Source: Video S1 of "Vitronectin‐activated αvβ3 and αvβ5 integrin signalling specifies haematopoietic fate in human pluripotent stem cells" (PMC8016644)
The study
The authors differentiate human pluripotent stem cells towards blood in a stepwise, serum-free monolayer culture on plates coated with defined matrix proteins. They compare vitronectin with Matrigel and other coatings, and test the part played by integrins using inhibitors and knockdown.

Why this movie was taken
It is part of the basic description of differentiating cultures on vitronectin, with no inhibitor mentioned. Cells are probably the H1 human embryonic stem cell line (the paper's default); the line and exact day of filming are not stated for the movie, but it is cited with day 6 cultures. Red is CD43, a surface marker used here for haematopoietic progenitor cells. Single panel, 12 frames; a green arrow marks a cell to follow. Scale bar 20 µm. The printed clock goes from 0 to 11 in steps that seem to be one second per frame; it is probably a frame counter, and the real interval is not given.

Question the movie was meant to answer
Do the shape, CD43 signal and number of cells at the arrow change over time, and if so how?

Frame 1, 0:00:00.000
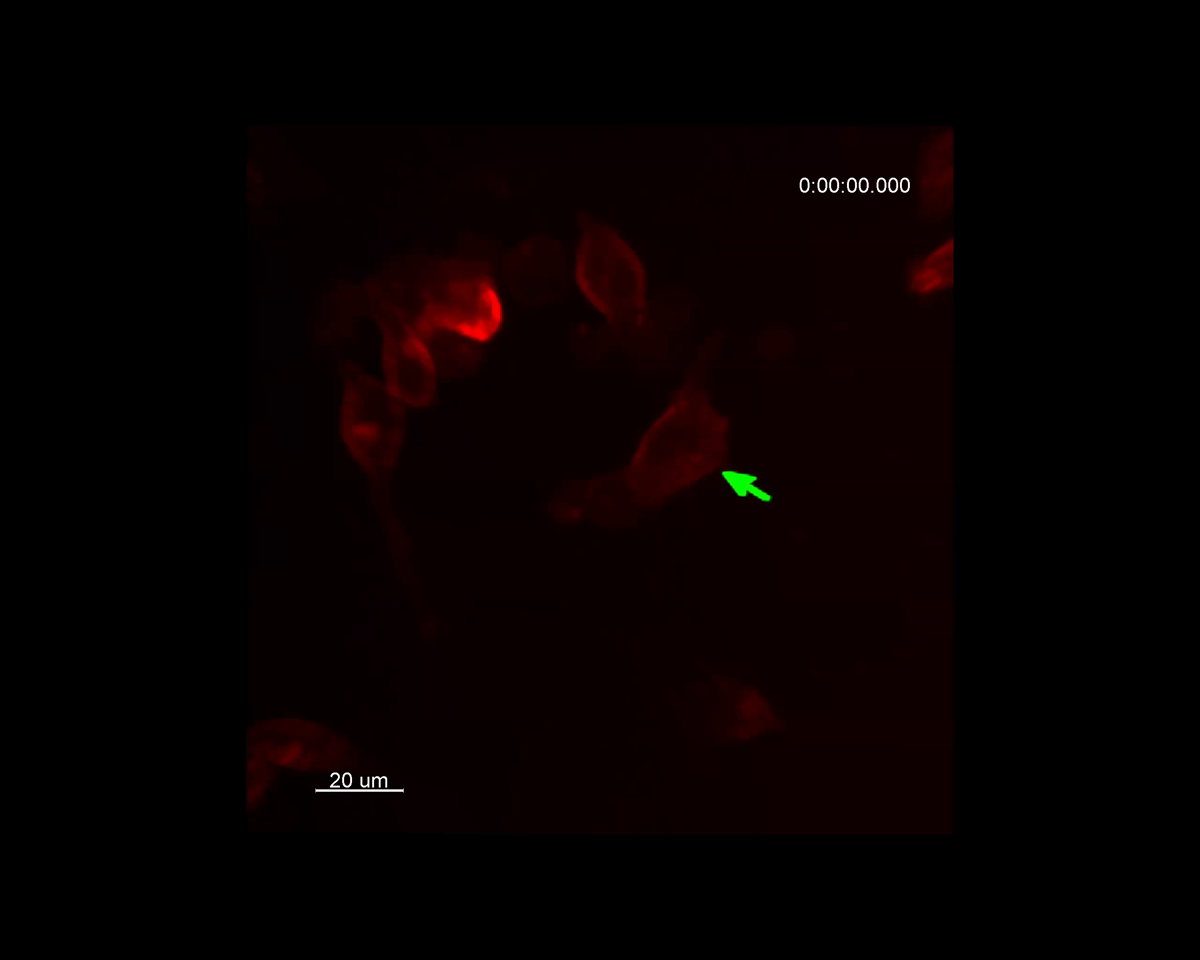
These are human pluripotent stem cells being steered into blood on vitronectin, probably around day 6. In such cultures, flat, adherent haemogenic endothelial cells are known to switch on blood genes, loosen their hold on matrix and neighbours, round up and sometimes divide: the endothelial-to-haematopoietic transition. Integrins such as αvβ3 and αvβ5 bind vitronectin and can signal as well as anchor. CD43, a heavily sialylated surface mucin, appears as cells commit to blood. The movie asks whether one cell changes its shape, CD43 level or number; without endothelial markers, its origin remains an inference.

At the start, the arrowed cell already carries CD43, but weakly, mostly along its outline as expected for a membrane protein. Its angular body, roughly 25 µm long, tapers into a process at one end and adjoins a dim extension or second cell at the other, so it is probably still spread and attached. Its neighbours are at mixed stages: several are spindle-shaped, one trailing a process over 30 µm long, while a more rounded cell has much stronger CD43 concentrated along one side. That could be polarised CD43, as in migrating leukocytes, or overlapping membrane. Inner spots in some cells may be CD43 in secretory or endocytic compartments.

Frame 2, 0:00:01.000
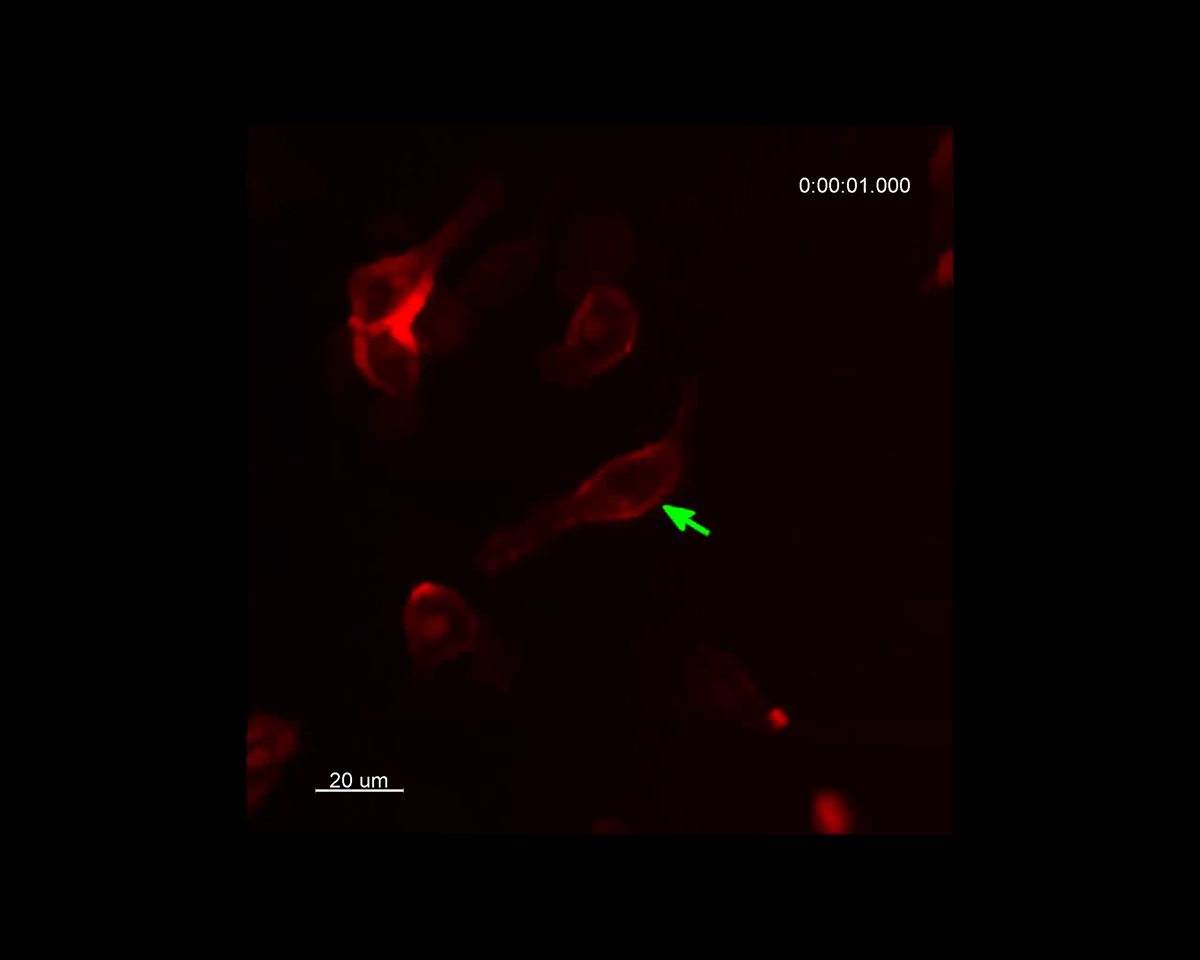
The arrowed cell is migrating while still anchored. Its body has moved about 14 µm toward the dim extension and narrowed into a spindle, leaving a thin tail behind. The extension now runs continuously from the body and reaches further out, so it was more likely the cell's own leading process than a second cell. Actin-driven protrusion, new integrin grip at the front and actomyosin pulling the body forward would explain this, though none is labelled. Such travel in one second is implausible, so each frame probably spans minutes or more.

CD43 outlines the cell a little more crisply, but narrowing or a focus change could do that without new protein. The cell has neither rounded up nor divided.

Its neighbours are also mobile: the spindle cell above is now rounder, with a central spot of CD43, perhaps in Golgi or endosomes. Two strongly CD43-positive cells abut, brightest near their contact, where overlapping membranes may add signal. Large displacements make their individual identities uncertain.

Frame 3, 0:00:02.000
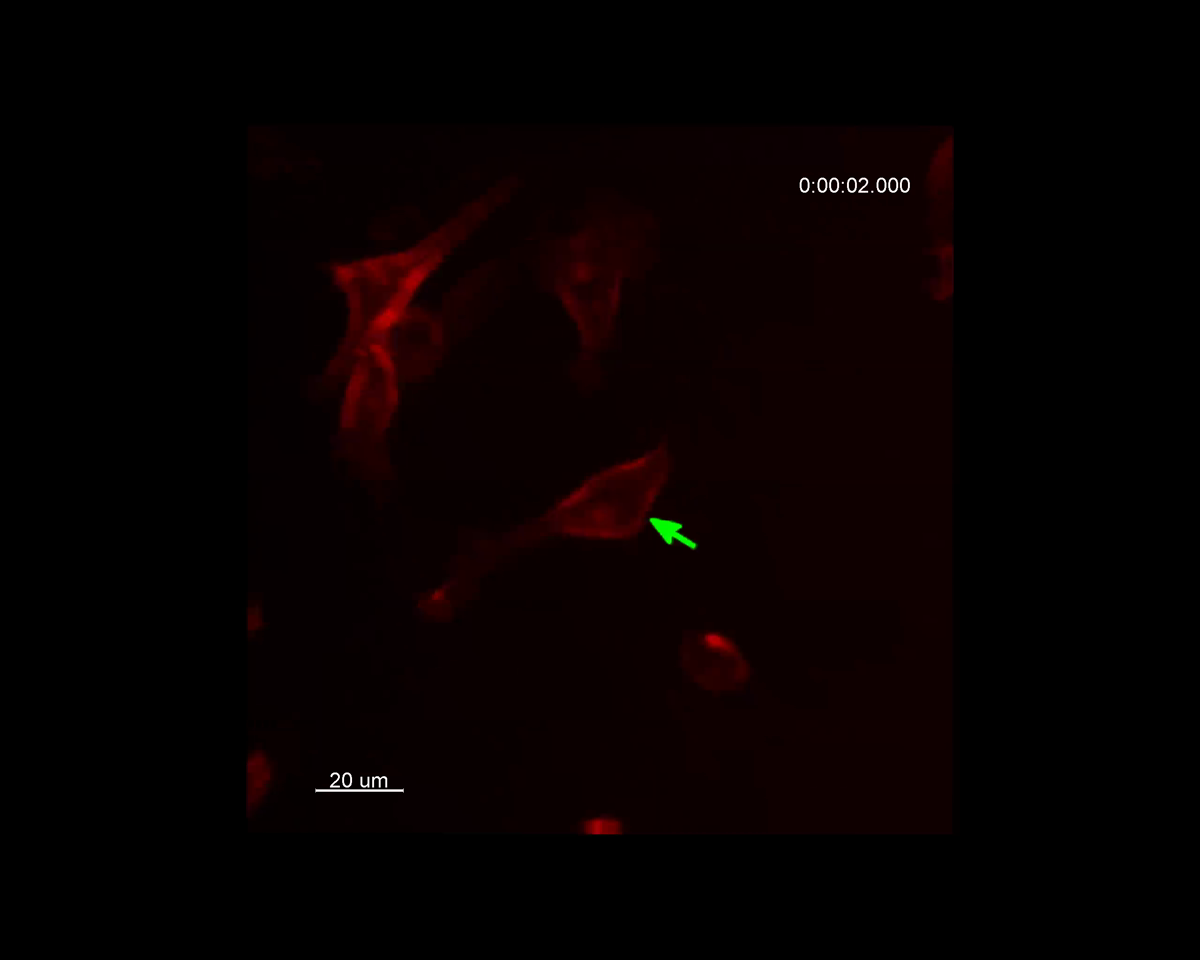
The arrowed cell is still crawling on its substrate, and most of its tail has now been retracted. The trailing process is about 14 µm shorter and reduced to a pointed corner, while the body has advanced only about 6 µm and broadened into a wedge. This fits release of rear adhesions and actomyosin contraction, probably with integrin turnover.

Its leading process appears to reach about 17 µm further and is thinner, ending in a small CD43-positive swelling. That could be a new adhesive tip, but a neighbour sat just there one frame earlier and is no longer visible, so the swelling may belong to that cell. CD43 still outlines the body at similar strength, with a faint inner patch, and the cell has neither rounded nor divided.

The abutting CD43-positive pair has elongated and its bright contact has faded, which favours membrane overlap there over locally enriched CD43. The rounder cell above now appears tapered; if it is the same cell, its rounding was reversible rather than a commitment to detach.

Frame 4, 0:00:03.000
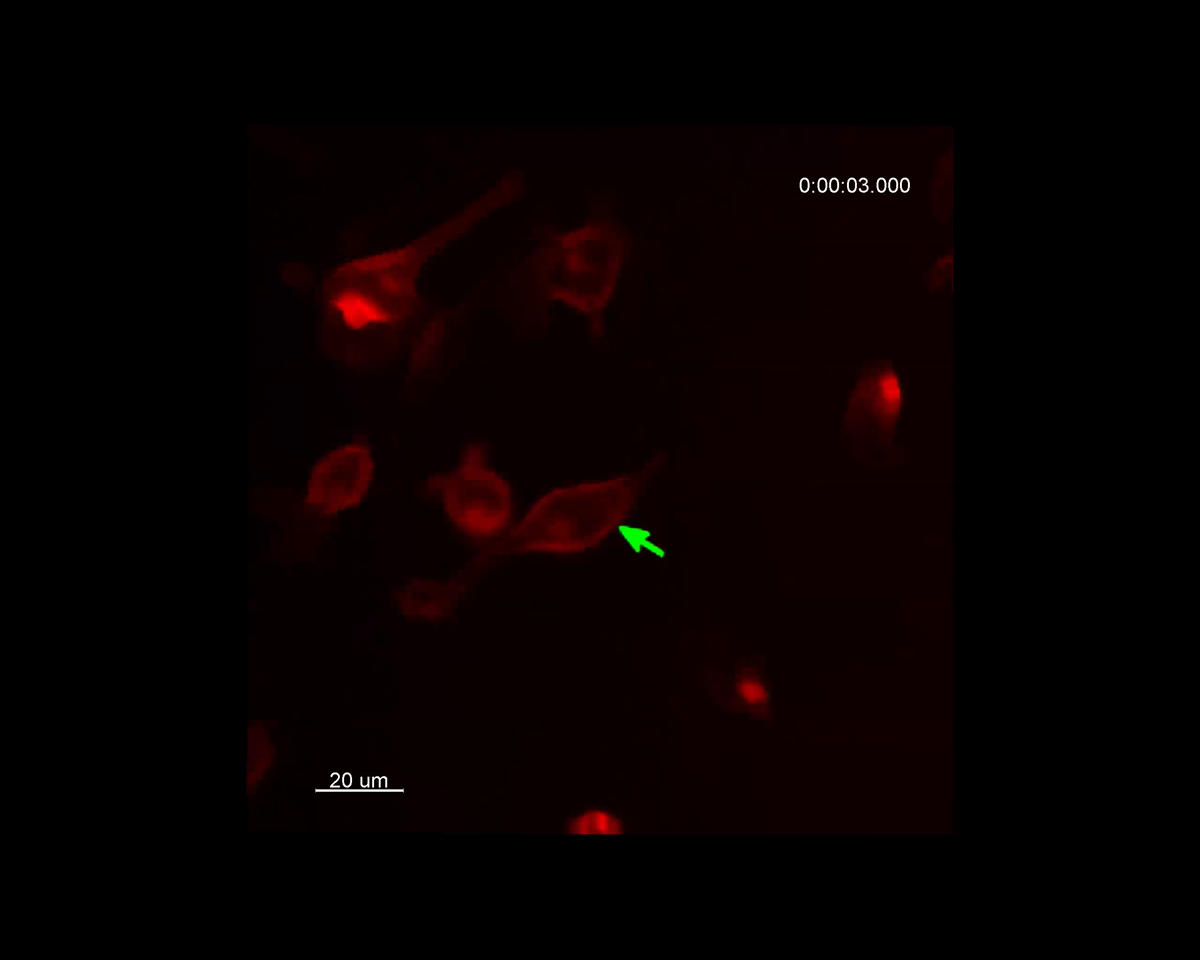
The arrowed cell keeps crawling by pulling its body along a process that seems to be held at both ends. The body has advanced about 9 µm while the rear tip has hardly moved, so the former trailing corner is drawn into a thin tail, probably by a persisting rear adhesion. The front swelling has also stayed nearly in place and broadened, and the stretch between it and the body has roughly halved. Its continued link to the process favours an anchored leading tip, though a small underlying cell remains possible. CD43 is still modest and mostly peripheral, with the same inner patch.

A rounded CD43-positive cell about 15 µm across, bearing two short protrusions, now touches the arrowed cell's front. It is unlikely to be a daughter: the arrowed cell neither rounded nor lost obvious volume. It more likely migrated in, perhaps from the cluster above, which has rearranged. That cluster's new intense CD43 patch could be polarised protein or membrane overlap with a dim cell beneath.

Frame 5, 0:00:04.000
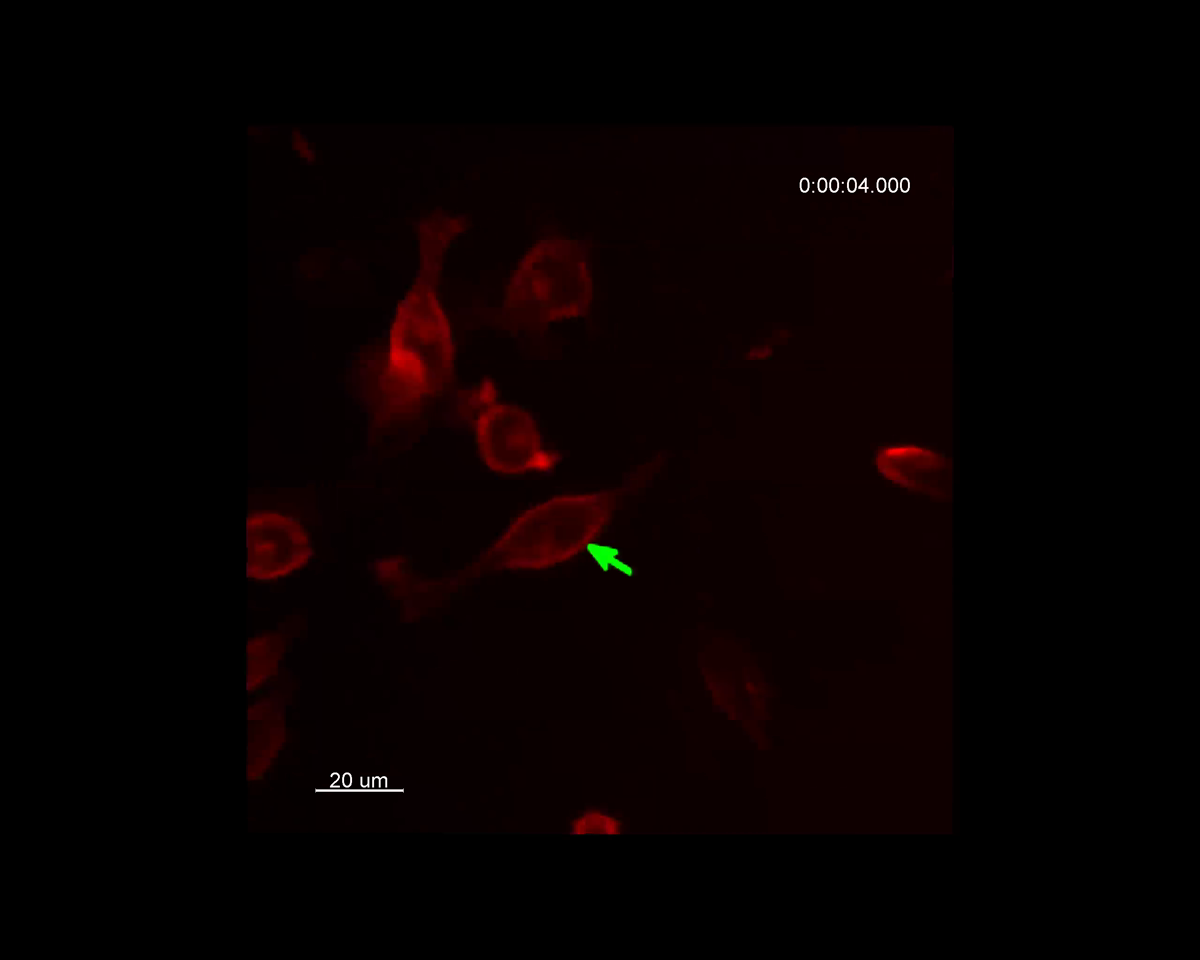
The arrowed cell is still crawling under tension between two holds. Its body has advanced about 5 µm while the rear tip has stayed put, so the tail has stretched to roughly 15 µm, which supports a persistent rear adhesion. The front has spread into a dim, forked end with a brighter CD43-positive tip several micrometres further on, probably a protrusion trying new grips on the matrix. CD43 on the body remains modest and mostly peripheral. The inner patch is less compact but still present, perhaps through a small focal shift. The cell has not rounded or divided.

The rounded neighbour, if the same cell, has moved about 16 µm away, so their contact was brief and left no visible link. CD43 is now concentrated in one of its short protrusions; in leukocytes CD43 gathers at the uropod [PMC3826749], but its direction of travel here does not clearly make this the rear.

The cluster above now resolves into a spindle cell over a blurred one, brightest where they meet, favouring overlap as the source of the intense patch.

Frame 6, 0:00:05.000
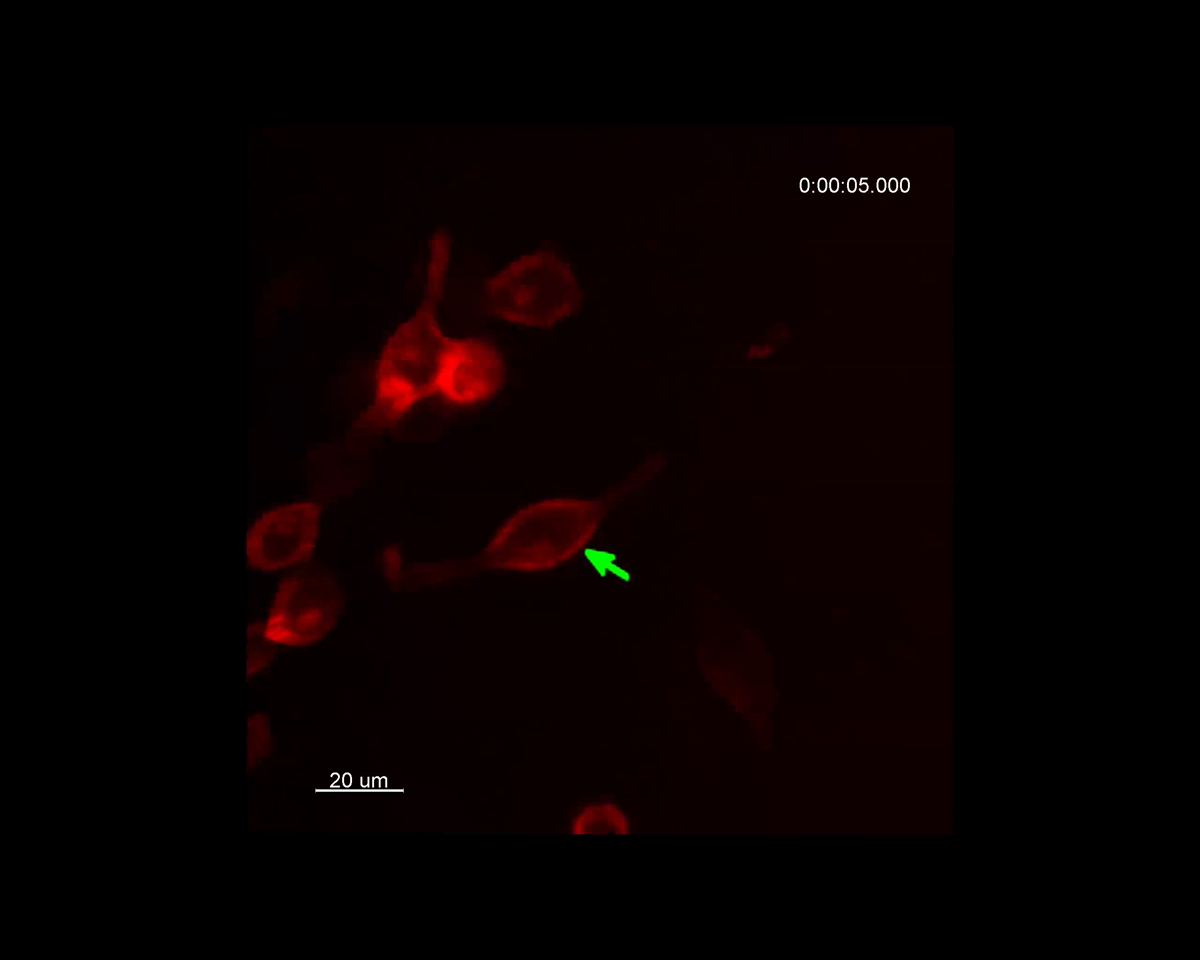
The arrowed cell has nearly stalled, as expected when pull at front and rear is balanced. Its body advanced only about 2 µm, against 5–9 µm in each of the previous two intervals, while the tail tip stayed put. At the front, the lower branch of the fork has withdrawn, leaving one straighter process that ends in a short crosswise bar near the earlier tip. The cell has probably kept one adhesive end and let the other go, though adhesions are unlabelled. CD43 is still mostly peripheral, with an inner patch, but over the body it is about 14% brighter at the same body area. Membrane drawn in from the withdrawn branch, a thicker body, a focus change or more surface CD43 could each explain so small a step. The cell is still single and spindle-shaped.

A rounded, intensely CD43-positive cell now touches the spindle cell above. If it is the earlier rounded neighbour, it moved about 18 µm and lost its protrusions. Focus or overlap could explain its brightening as well as added surface CD43. The spindle cell's bright lower patch persists although the blurred cell has mostly gone, which weakens my overlap explanation and makes polarised CD43 more plausible.

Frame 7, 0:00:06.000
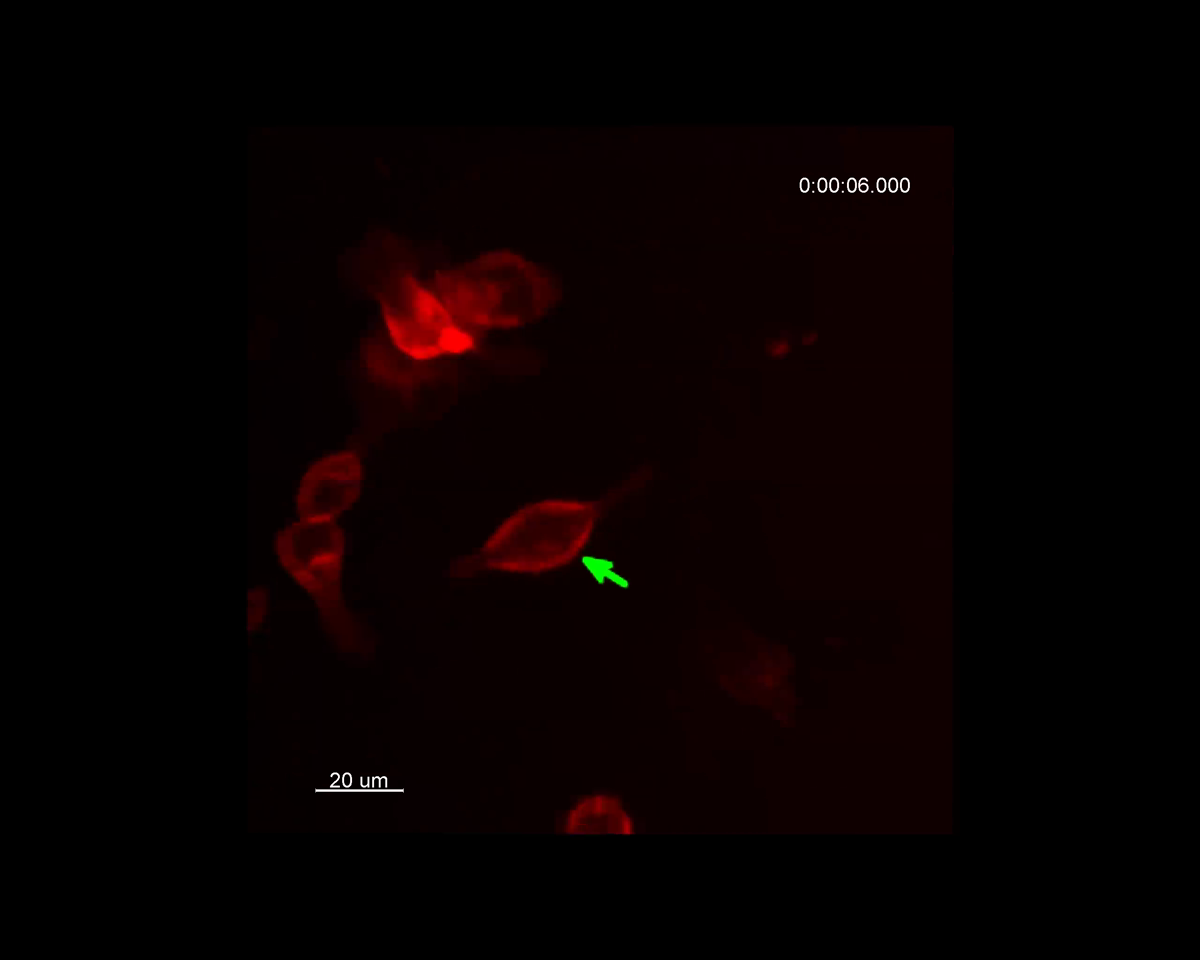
The arrowed cell has given up its leading grip and paused. Its front process has shortened from about 24 µm to 8 µm and the crosswise end has gone, probably because the tip's adhesion failed and the process was pulled back, although part of it may have left focus. The body moved barely 1 µm and did not recoil toward the tail, which has shortened by only a few micrometres. This weakens my view of a body balanced between two end holds: it is probably anchored beneath itself as well.

CD43 over the body has risen again, by about 15%, and is now roughly half as bright again as at clock 1, over the same body area. The whole cell, processes included, gained less, about a fifth, so withdrawn membrane probably supplies part of the rise. The rest could be more surface CD43, more bound label, or a thicker or better-focused body; a dim, flat neighbour showed no matching climb, so the whole image did not simply brighten. The cell is still single and spindle-shaped.

Two CD43-positive neighbours moved about 13–15 µm toward the cluster and now abut, the lower one trailing a process. Their shared border is bright, as expected for two apposed membranes. In the cluster, a wedge-shaped cell bears a compact, intense CD43 spot, possibly a uropod-like cap, a bleb or overlap; its identity after such rearrangement is uncertain.

